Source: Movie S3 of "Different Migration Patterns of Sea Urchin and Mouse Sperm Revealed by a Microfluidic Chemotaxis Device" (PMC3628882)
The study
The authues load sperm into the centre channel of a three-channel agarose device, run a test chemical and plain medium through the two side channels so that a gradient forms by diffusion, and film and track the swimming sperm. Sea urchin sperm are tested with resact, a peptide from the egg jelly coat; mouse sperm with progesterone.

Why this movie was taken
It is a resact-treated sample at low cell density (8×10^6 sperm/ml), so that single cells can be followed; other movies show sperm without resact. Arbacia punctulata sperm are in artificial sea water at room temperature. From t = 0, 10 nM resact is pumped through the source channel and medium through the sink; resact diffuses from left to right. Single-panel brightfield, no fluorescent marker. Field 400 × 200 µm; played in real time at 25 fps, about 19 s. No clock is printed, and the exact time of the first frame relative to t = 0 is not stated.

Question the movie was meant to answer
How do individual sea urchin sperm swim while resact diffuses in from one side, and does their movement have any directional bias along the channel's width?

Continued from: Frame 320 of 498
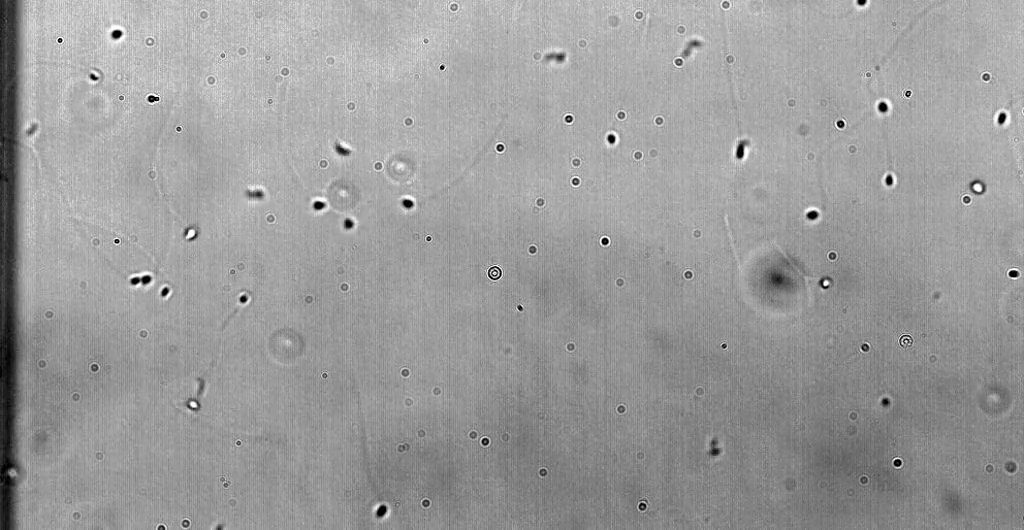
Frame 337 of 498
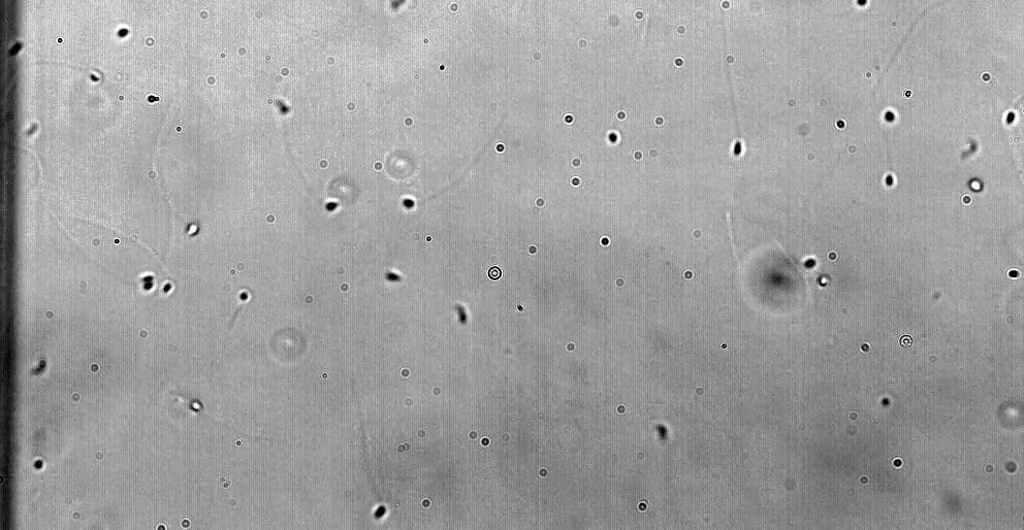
Three sperm run sourceward together, then diverge, so a shared heading lasts only a fraction of a second. One bends gently counterclockwise at about 200 µm/s, gains nearly 130 µm and reaches the source wall; another leaves the field; the third probably curls sharply counterclockwise and heads back down-gradient. A calcium-evoked turn could produce that reversal, but its tight path is difficult to follow. Farther from the source, one swimmer turns clockwise into a 100 µm sourceward run at about 250 µm/s, while another curves clockwise by some 70° to travel down-gradient.

Near the source, a swimmer probably turns clockwise while its head changes from dark to bright and fades, supporting departure from the focal plane. The adjacent resting pair swivels as it passes, then holds, suggesting contact or flow more than sustained beating.

The sink-side crawler now moves about 19 µm almost entirely along the channel, so its earlier sourceward progress was not a sustained bias.

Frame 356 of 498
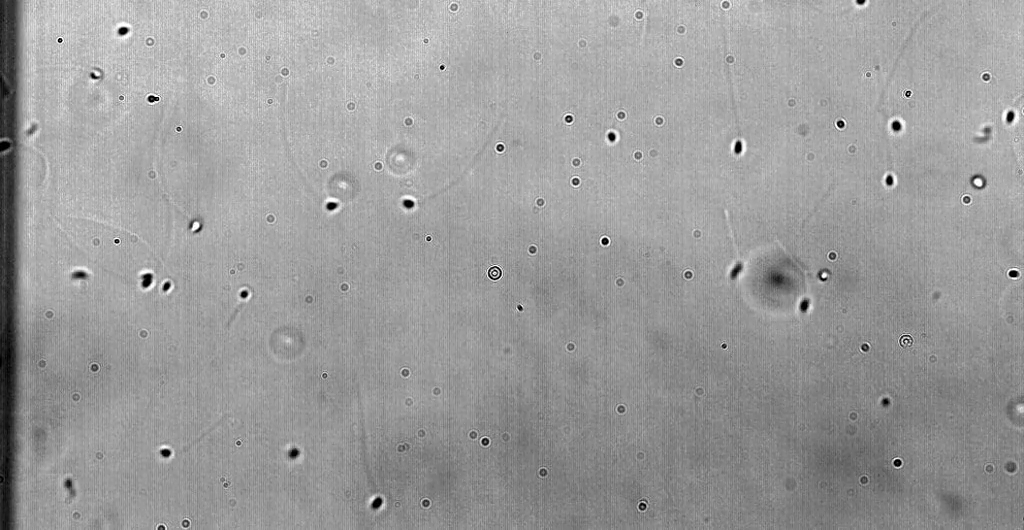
Beat asymmetry still sets each sperm's path, and opposite curvatures carry cells both up and down the expected gradient. In 0.76 s, one swimmer leaves the source side at about 250 µm/s and turns clockwise through some 150°, past the resting pair, ending parallel to the wall about 100 µm farther from the source. Mid-channel, another curves counterclockwise by about 100° yet travels some 130 µm down-gradient. A third, with similar curvature, gains about 120 µm sourceward. Similar turns with opposite outcomes suggest that starting heading matters as much as any resact-evoked steering.

Near the source, a resting cell restarts as a swimmer approaches its flagellum, so contact or flow may have released it. Its head turns from bright to dark, suggesting a change of depth or tilt; it moves away from the source at about 75 µm/s, then turns clockwise and sourceward at up to roughly 110 µm/s. The sink-side crawler continues along the channel at about 20 µm/s. Wall visits still bring no accumulation.

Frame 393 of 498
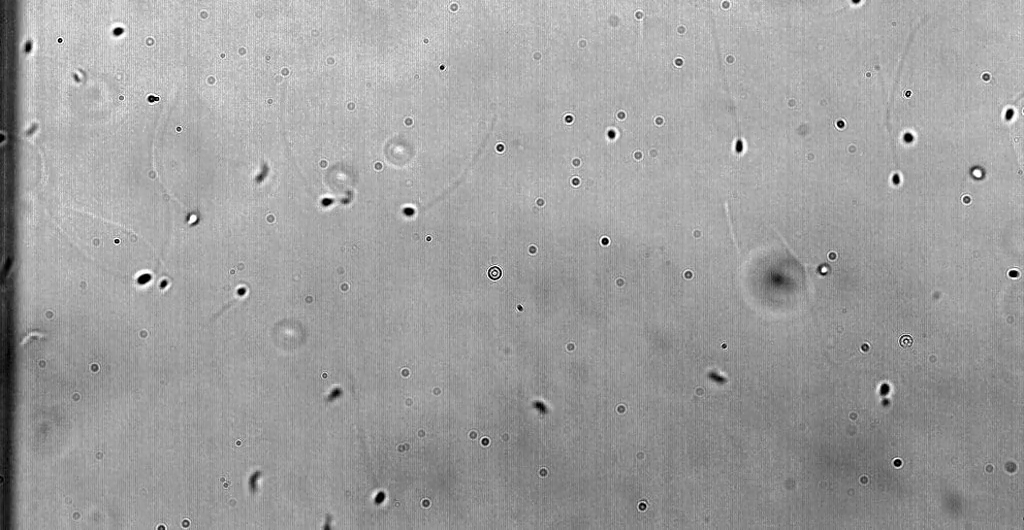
Flagellar propulsion varies several-fold between cells without tracking direction along the gradient. One sperm leaves the source wall nearly straight and covers some 130 µm in 1.3 s at about 100 µm/s, less than half the usual speed. Its defocused head suggests that part of its motion may be in depth. Another leaves the source side on a similar heading at about 240 µm/s. A third, at 200 µm/s, bends counterclockwise by roughly 120° and ends about 130 µm farther from the source. Against these, one sperm arcs clockwise sourceward at about 255 µm/s, gaining some 160 µm. Mid-channel and beyond, a fourth turns counterclockwise through about 290° in 1.2 s, ending almost level with where it started across the gradient.

The sink-side crawler turns away from the source, accelerates from about 20 to 60 µm/s, then slows on reaching a small fixed particle on the surface. Partial release from the surface followed by contact fits better than attraction.

Most clear swimmers now lie in the source-side half, several near the wall. That is the distribution attraction would give, but they were largely mid-channel 0.7 s earlier and some are moving down-gradient, so persistence is needed before calling it bias.

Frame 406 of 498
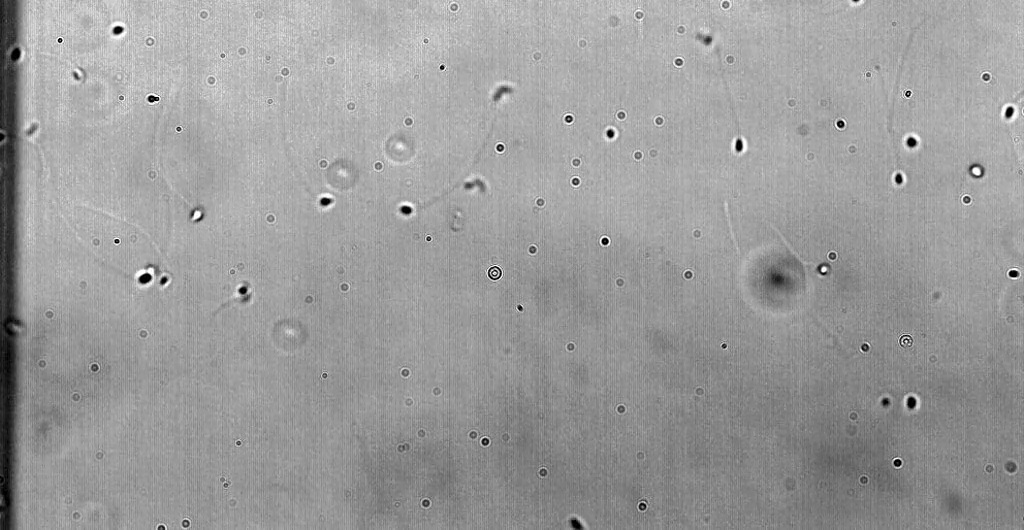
The source-side grouping of swimmers dissolves within 0.52 s, so it was a brief coincidence of independent paths rather than sustained attraction. Three sperm that entered the field run down-gradient together, the trackable ones at about 220–295 µm/s, and by the end most clear swimmers are mid-channel or farther.

Against this, one sperm runs almost straight sourceward for about 120 µm at 260 µm/s, reaching the wall region. Another heads sourceward for some 50 µm, then bends counterclockwise by about 110° to swim along the channel. Resact-evoked steering could give either path; the down-gradient group is the more curved here.

Beside the wall, a defocused sperm probably moves out, slows and drifts back, as steep swimming in depth or a wall encounter would produce. A compact resting cell restarts with no swimmer visibly touching it, so release need not require contact. The sink-side crawler slips past the fixed particle and moves away from the source at about 20 µm/s; that contact did not hold it.

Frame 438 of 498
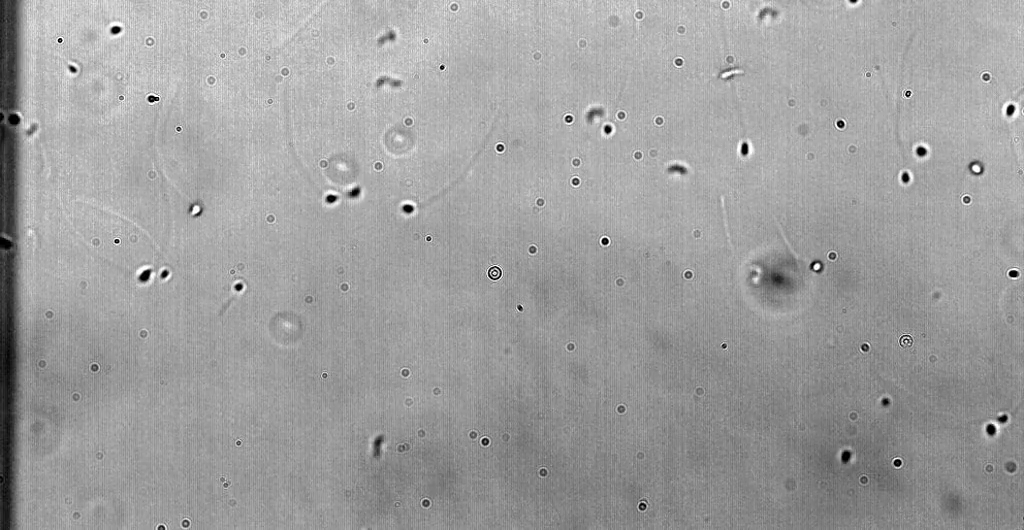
Three sperm leave the source side within a fraction of a second of each other, all down the expected gradient at roughly 170–270 µm/s, then fan out. One bends clockwise to run along the channel, one veers the other way, and one ends beside a resting cell. Shared departure followed by divergence fits deflection from the wall and differing beat asymmetry better than a common resact response.

A slower sperm swims nearly straight away from the source for about 120 µm in 1.3 s at a steady 95 µm/s, its head contrast alternating between bright and dark. It is probably the half-speed cell seen leaving the wall earlier. Tilted or helical swimming could explain both its low projected speed and changing focus; its long down-gradient path is not what attraction predicts.

Farther out, another probably turns sharply clockwise and heads sourceward. The sink-side crawler moves another 30 µm away from the source. Fast swimmers finish mostly mid-channel, again without accumulation at the source wall.

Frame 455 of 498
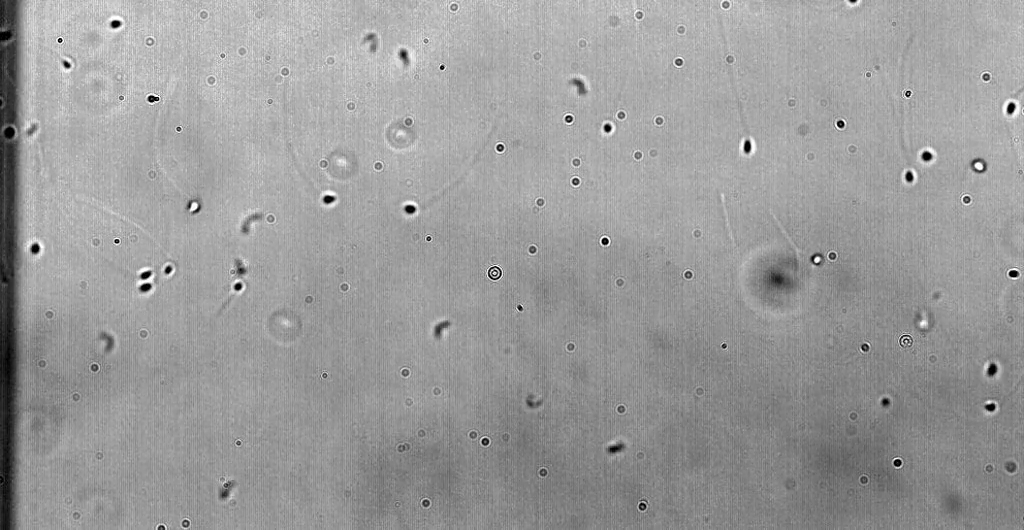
Sperm leave the source side again on diverging paths, as individual beat asymmetry and wall encounters would produce. Two swimmers converge near it, cross beside a resting cell and probably continue down-gradient, while another reaches the wall. Farther along, one turns clockwise by about 65–90° and travels some 90 µm down-gradient at 180 µm/s; another runs about 75 µm along the channel at 260 µm/s.

The half-speed sperm still swims nearly straight down-gradient at about 100 µm/s, passing a resting cell without stopping. Its persistence favours a weak or tilted beat over brief surface drag; in other work, sperm of this species far from surfaces swim on helices about 17 µm wide whose axis advances at roughly 125 µm/s (PMC4557273), which would look much like this in projection.

At the source wall, a compact head emerges, retreats and re-emerges over roughly 10 µm, suggesting confinement or tethered beating. The resting "pair" nearby shows three heads again as its larger member splits in two. These are the three cells that have rested together since the start; two had swivelled until they overlapped. More swimmers end in the source half, but mixed headings do not establish bias.

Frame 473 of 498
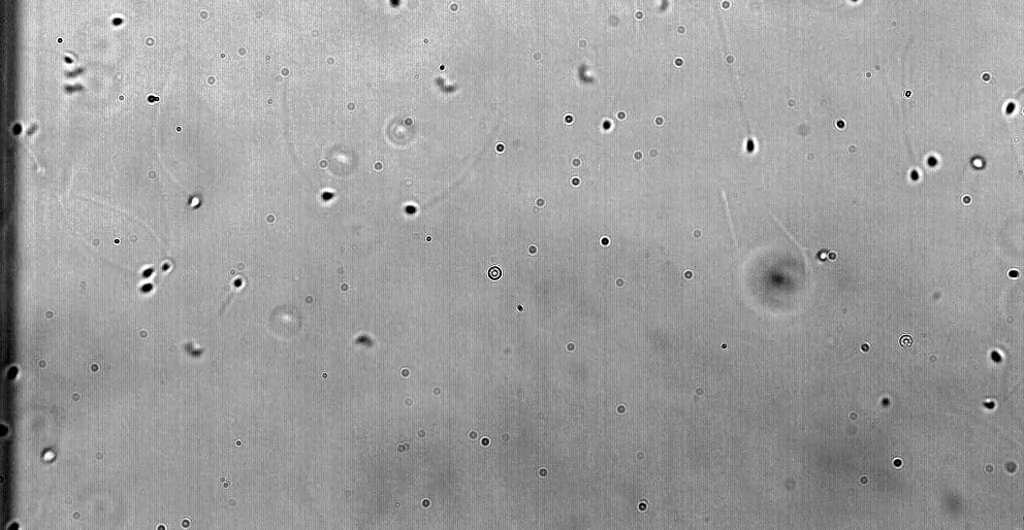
Beat asymmetry steers two neighbouring sperm to opposite outcomes while propulsion stays nearly constant. One leaving the source side probably turns counterclockwise by about 180° among resting cells, then runs roughly 120 µm sourceward at 290 µm/s. The other turns counterclockwise by some 120° at 230 µm/s, yet ends about 70 µm farther from the source, swimming along the channel. A third travels 130 µm down-gradient, bending gently clockwise. The first path fits resact steering, but the others show that similar beating also carries cells away.

Two sperm swim sourceward side by side; one continues at 200 µm/s while the other nearly stops for at least 0.2 s, probably through adhesion or contact. The half-speed sperm leaves the field on the sink side, still near 95 µm/s; a resting cell shifts about 5 µm as it passes.

At the source wall, one arrival probably stays about 0.5 s and more heads now touch it. Wall trapping could explain this as well as attraction.

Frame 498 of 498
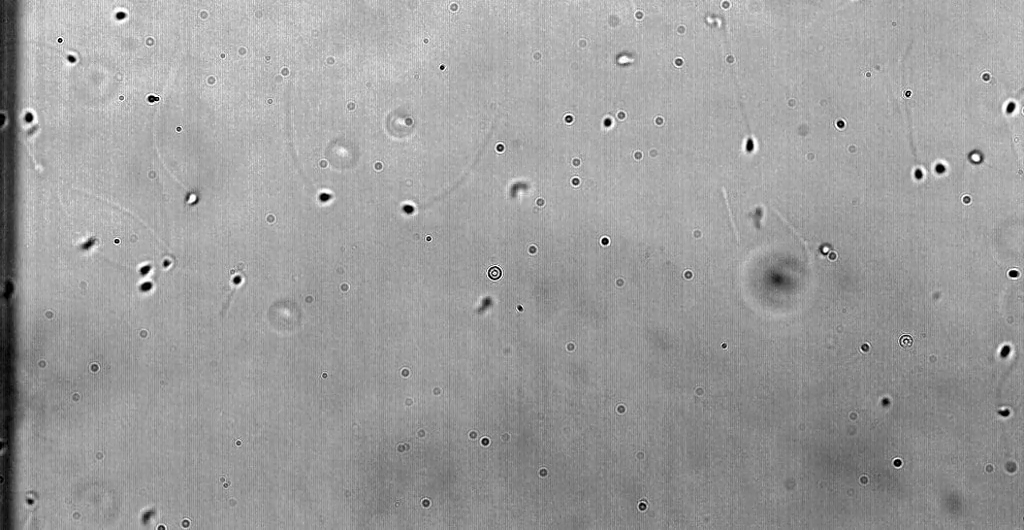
Sperm still turn back from the source wall as readily as they reach it. One curves counterclockwise sourceward at about 200 µm/s and probably meets the wall; about 0.4 s later what is probably the same cell leaves up along it and then down-gradient. A compact head at the wall also vanishes as a faint swimmer appears nearby, so it probably restarted. This weakens my suggestion of growing wall trapping.

Two other sperm run sourceward. One gains about 110 µm, its head briefly turning bright as it changes depth or tilt, and fades from focus some 40 µm short of the wall. The other, far out in the channel, runs nearly straight for about 150 µm at 280 µm/s. Against them, one gently curving swimmer covers some 225 µm down-gradient at 275 µm/s and leaves on the sink side, and another curves counterclockwise away from the source.

Clear swimmers finish mostly mid-channel. Over the 20 s, the paths I could follow show variable curvature, circling, reversible arrests and wall deflection. Sourceward stretches were often the straighter ones, as resact steering predicts, but no net drift or build-up toward resact is apparent. A gradient still forming remains possible.

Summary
Each *Arbacia* sperm is driven by a flagellum whose beat asymmetry sets path curvature. In other work, resact steers by timing calcium-driven turns; calcium is not visible here. Fast swimmers covered about 200–290 µm/s throughout, on paths from nearly straight to closed circles. Several turned through more than 360° on loops 80–140 µm across (0–2.0 s, 3.4–7.9 s, 14.5–16.2 s); one made repeated loops only 25–35 µm across (8.7–9.5 s). About two thirds of the clearly curved tracks were counterclockwise, and contrast changes suggest swimming in depth. Cells stopped and restarted, sometimes after a neighbour passed, sometimes without contact, so arrest is often reversible. Swimmers reached the source wall and left again; a source-side grouping at 15.7 s dissolved by 16.2 s.

Many resting cells drift the same way along the channel over 20 s while surface debris stays fixed, so residual flow probably carries them; some of the creep credited to weak beating or contact is better explained this way.

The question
The movie answers this partly. Individuals circle, curve and run straight, interrupted by arrests (frames 1–65, 87–199, 230–256). Tracking the fast swimmers gives no net drift across the channel: mean velocity was 8 µm/s away from the source (95% interval −17 to +34), so a drift under about a tenth of swimming speed would be missed. There was no lasting build-up at the source wall. Path shape, however, did depend on heading. Sourceward swimming was straighter than swimming away (median curvature about 0.5 against 0.7–0.8° per µm), and nearly straight stretches of at least 90 µm numbered 29 sourceward, 9 away and 28 along the channel. In the resact-free movie they numbered 8, 8 and 17, and curvature did not clearly differ with heading. This is the bias that resact steering predicts, though it rests on one movie of each kind, and cells contributed more than one stretch. The gradient is invisible and its age uncertain.

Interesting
1. Straighter up-gradient, yet no net drift. Calcium falling as resact rises would make the beat more symmetric; walls sending cells back on curved paths could balance the flux. I am fairly confident of the asymmetry, less of its cause. Swapping source and sink should reverse it.

2. Circlers that do and do not drift. A counterclockwise arc returned to the far edge of the field about every 1.15 s for 13 s, probably one cell, its loop centre staying within about 20 µm across the gradient. Another loop moved about 50 µm sourceward in one lap (frames 127–199). Resact-free loop centres wandered as much, so drift of single circles is weak evidence. Paths in the resact-free movie were tighter and almost all clockwise; a different swimming depth or surface, or resact itself, could explain the contrast. Repeating both conditions at known depth would tell.

3. Reversible arrest and drift. About 20 sperm rested here, against two or three in the resact-free movie. Adhesion, chamber age or calcium-induced quiescence could explain the excess. Defocused resting cells moved 40–48 µm along the channel and many sharp ones 10–20 µm, which suggests shear flow. Test with non-stick coatings, beads, and flagellar calcium imaging.

4. A persistent half-speed swimmer went nearly straight down-gradient at about 95–100 µm/s (frames 356–466), its head contrast later alternating about three times a second. Sperm of this species swimming freely follow helices with a 0.38 s period and roughly 125 µm/s of forward progress (PMC4557273), so helical swimming away from a surface is the best guess. Three-dimensional tracking would settle it.

